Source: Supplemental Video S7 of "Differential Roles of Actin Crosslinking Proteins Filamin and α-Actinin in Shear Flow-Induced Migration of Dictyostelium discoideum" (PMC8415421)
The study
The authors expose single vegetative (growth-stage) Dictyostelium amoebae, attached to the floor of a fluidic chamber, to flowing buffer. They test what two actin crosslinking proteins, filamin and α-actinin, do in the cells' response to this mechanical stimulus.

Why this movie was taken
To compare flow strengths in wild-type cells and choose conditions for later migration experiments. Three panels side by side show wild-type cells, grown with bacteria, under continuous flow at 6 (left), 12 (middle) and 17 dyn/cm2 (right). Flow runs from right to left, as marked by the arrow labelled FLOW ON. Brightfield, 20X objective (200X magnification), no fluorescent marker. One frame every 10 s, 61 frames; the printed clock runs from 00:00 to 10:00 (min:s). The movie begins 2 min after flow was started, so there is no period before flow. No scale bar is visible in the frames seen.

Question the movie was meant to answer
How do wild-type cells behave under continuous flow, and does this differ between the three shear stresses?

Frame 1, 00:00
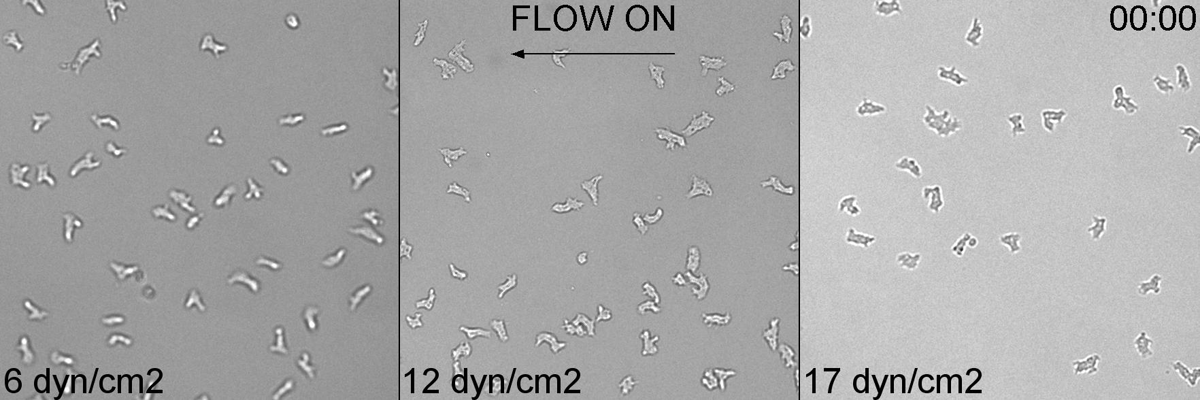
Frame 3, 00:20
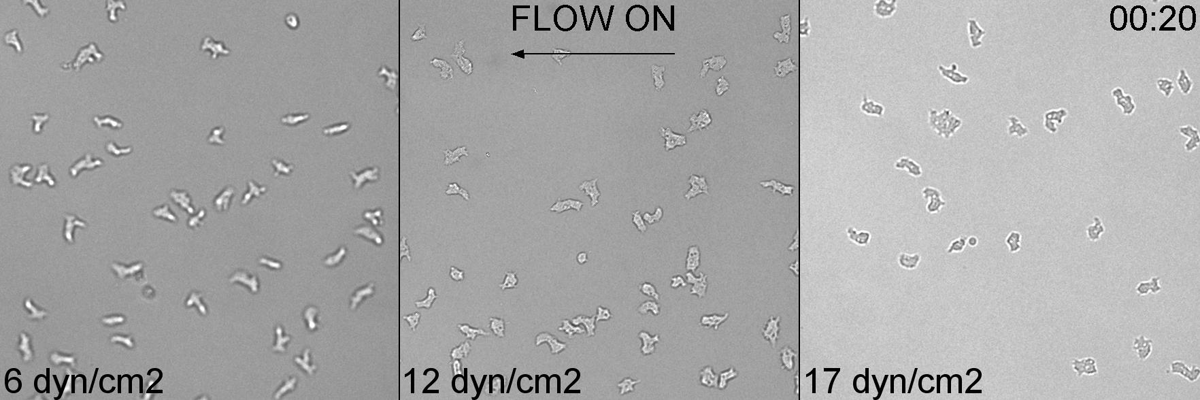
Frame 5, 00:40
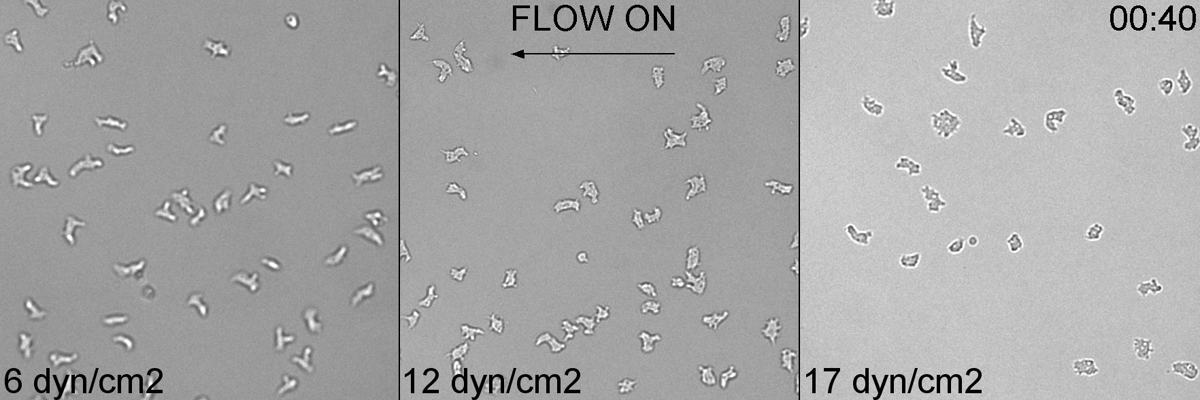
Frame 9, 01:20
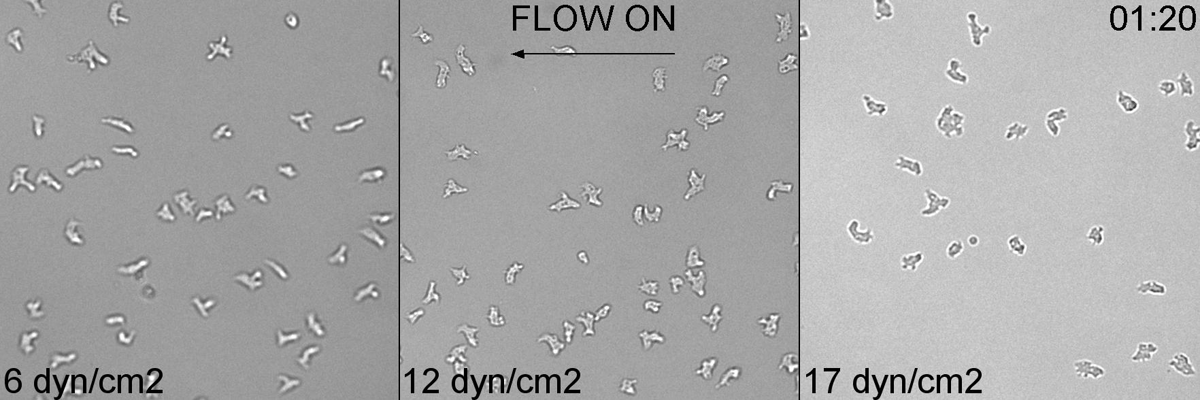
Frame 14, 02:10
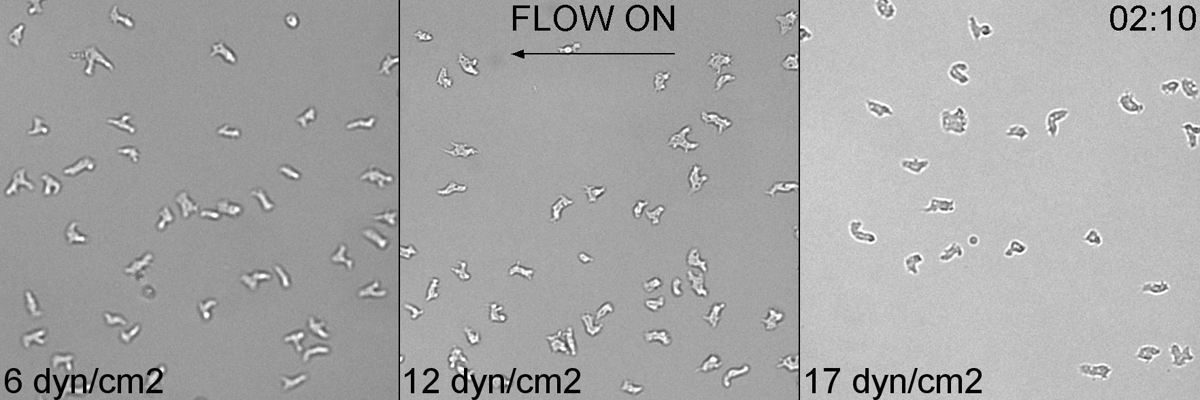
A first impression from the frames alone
At the strongest flow, travel direction appears to depend on cell size. Seen: the large lobed cell advances upstream across the whole movie, while several of the smallest cells end downstream of where they began. My notes give a rank correlation of about 0.8 in 19 cells, with first-minute area already predictive, weaker at 12 and absent at 6. At 6, one of the largest cells is a slow mover. Inference: adhesive or traction capacity may grow faster with size than drag does, so a size-dependent stall stress would show up only near the limit. This would be a mechanical limit on upstream crawling, distinct from sensing direction. Projected area mixes volume with spreading, and one field with few cells could mislead.

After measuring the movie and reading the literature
Near the flow limit, small-outlined amoebae lose ground
In the one field filmed at the strongest flow, the four of 17 tracked amoebae that ended downstream were all among the five with the smallest outlines, while all 12 with larger outlines ended upstream or level; whether size itself is the cause is untested.

First the limits: there is one field at 17 dyn/cm2 and no replicate; volume, contact area and pre-flow size cannot be measured from it; and the polarity test that could have separated pushing from crawling was inconclusive.

Dictyostelium amoebae crawl against moderate flow. The source paper says of this movie that cells go upstream at 6 and 12 dyn/cm2 but begin to lose direction and detach by 17. The question is which cells lose direction.

At 17, of 17 cells tracked nearly throughout, 4 of the 5 smallest outlines ended downstream and 0 of the other 12 did. Area and upstream velocity correlate at 0.88 in these cells, at 0.77 in 21 hand-linked tracks and at 0.66 in 23 tracks from a cruder tracker. The first minute's area predicts it (0.80 and 0.68). It survives removal of the large lobed cell, control for starting position and jackknife. A fixed particle shows no drift. At 12 and 6 the same measurement gives 0.14 and -0.14, 30 cells each.

Some results cut against a tidy story. Three cells with average or larger outlines merely held position, and one of 356 px2 ended slightly downstream. Area also correlates with sideways velocity at 17. Filamin-mutant cells at 6 in Video 8 show a weak area trend, sometimes significant, often with a trend in speed; cells without flow in Video 3 show none.

Total path length does not fall significantly with small size, so small cells lose upstream progress rather than motility. The larger half at 17 advances as fast as cells at 6 and 12; the smaller half keeps about a tenth of that. Abrupt downstream steps occur in 6 of 9 smaller and 0 of 8 larger cells at 17, but one larger cell steps back by a 20 s criterion, at 12 they occur in 2 of 15 smaller and 4 of 15 larger cells, and removing them leaves the relation (0.85).

My leading reading, untested, is that small or weakly adhering cells cannot hold against the flow. A few frames with the tail pointing downstream during downstream movement fit it. A size-dependent switch of active crawling, or a one-field accident, remains possible. Within-cell area changes do not predict velocity, so the trait seems stable per cell, but area does not distinguish size from adhesiveness.

The paper passages, Figure 6 and the supplement contain no size analysis. The nearest opened work, PMC11592243, compares adhesion strains, not sizes. Older detachment work, PMC1302030, was not opened. Replicate fields at 12 to 25 dyn/cm2 with volume and contact area would decide.

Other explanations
1. Active size-dependent switch of crawling direction, about 25%. For: relation persists without slips and in the median step (0.86). Undecided: mask asymmetry follows velocity only weakly at 6 and 12 (|rho| 0.12-0.19) and not at 17 (0.05-0.10), so it can neither support nor exclude this.
2. One-field coincidence or local confounder (neighbours, local flow, vertical position), about 20%. For: one field, 17-21 cells, and an area relation to sideways velocity as well. Against: partial on start x 0.76, jackknife, split halves.
3. Tracking or drift artefact, about 5%. Against: fixed particle, two trackers, hand links checked by eye, null at 6 and 12.
4. Outline area marks an adhesive or shape state rather than size: compatible with the best explanation and not separable here. Area was first measured 2 min after flow began.
5. Small cells simply less motile: not supported; path length not significantly lower.

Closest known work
Nearest opened: PMC8415421 (passages, same movie): population-level loss of direction and detachment at 17. New here: which cells lose direction, sorted by outline area.
PMC11592243 (opened, passages): under shear Dictyostelium stop, round up with less contact, then detach; phg2 adhesion mutants move along the flow while wild type stays diffusive; quotes lognormal detachment thresholds. Same: adhesion differences near the limit. Differs: compares strains, no size relation in the passages read.
PMC3919814 (opened, passages): wild type moves with the flow at 4 Pa; pkd2 mutants do not orient. No size relation found.
PMC4160188 (opened, passages): low-stress guidance and detachment limits. No size relation found.
PMC1302030 (Decave 2002 detachment kinetics; not opened, known from the reference list): may contain a size-dependent threshold; unchecked.
PMC12824319 (giant cells; not opened, opening seen): possible test tool.

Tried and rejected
Stage drift (none). Dominance of the lobed cell (without it 0.85). Start-x confound (partial 0.76). Wider area range at 17 (range-matched 0.86). Low motility of small cells (not supported). Within-cell area as driver (0.10). Slips as sole cause (0.85 without them). Shape polarity (too weak, inconclusive). Mean brightness as height proxy (0.17, no relation). Template drift check failed (low scores) and was replaced by the particle track. A first polarity script returned nothing and was rerun.

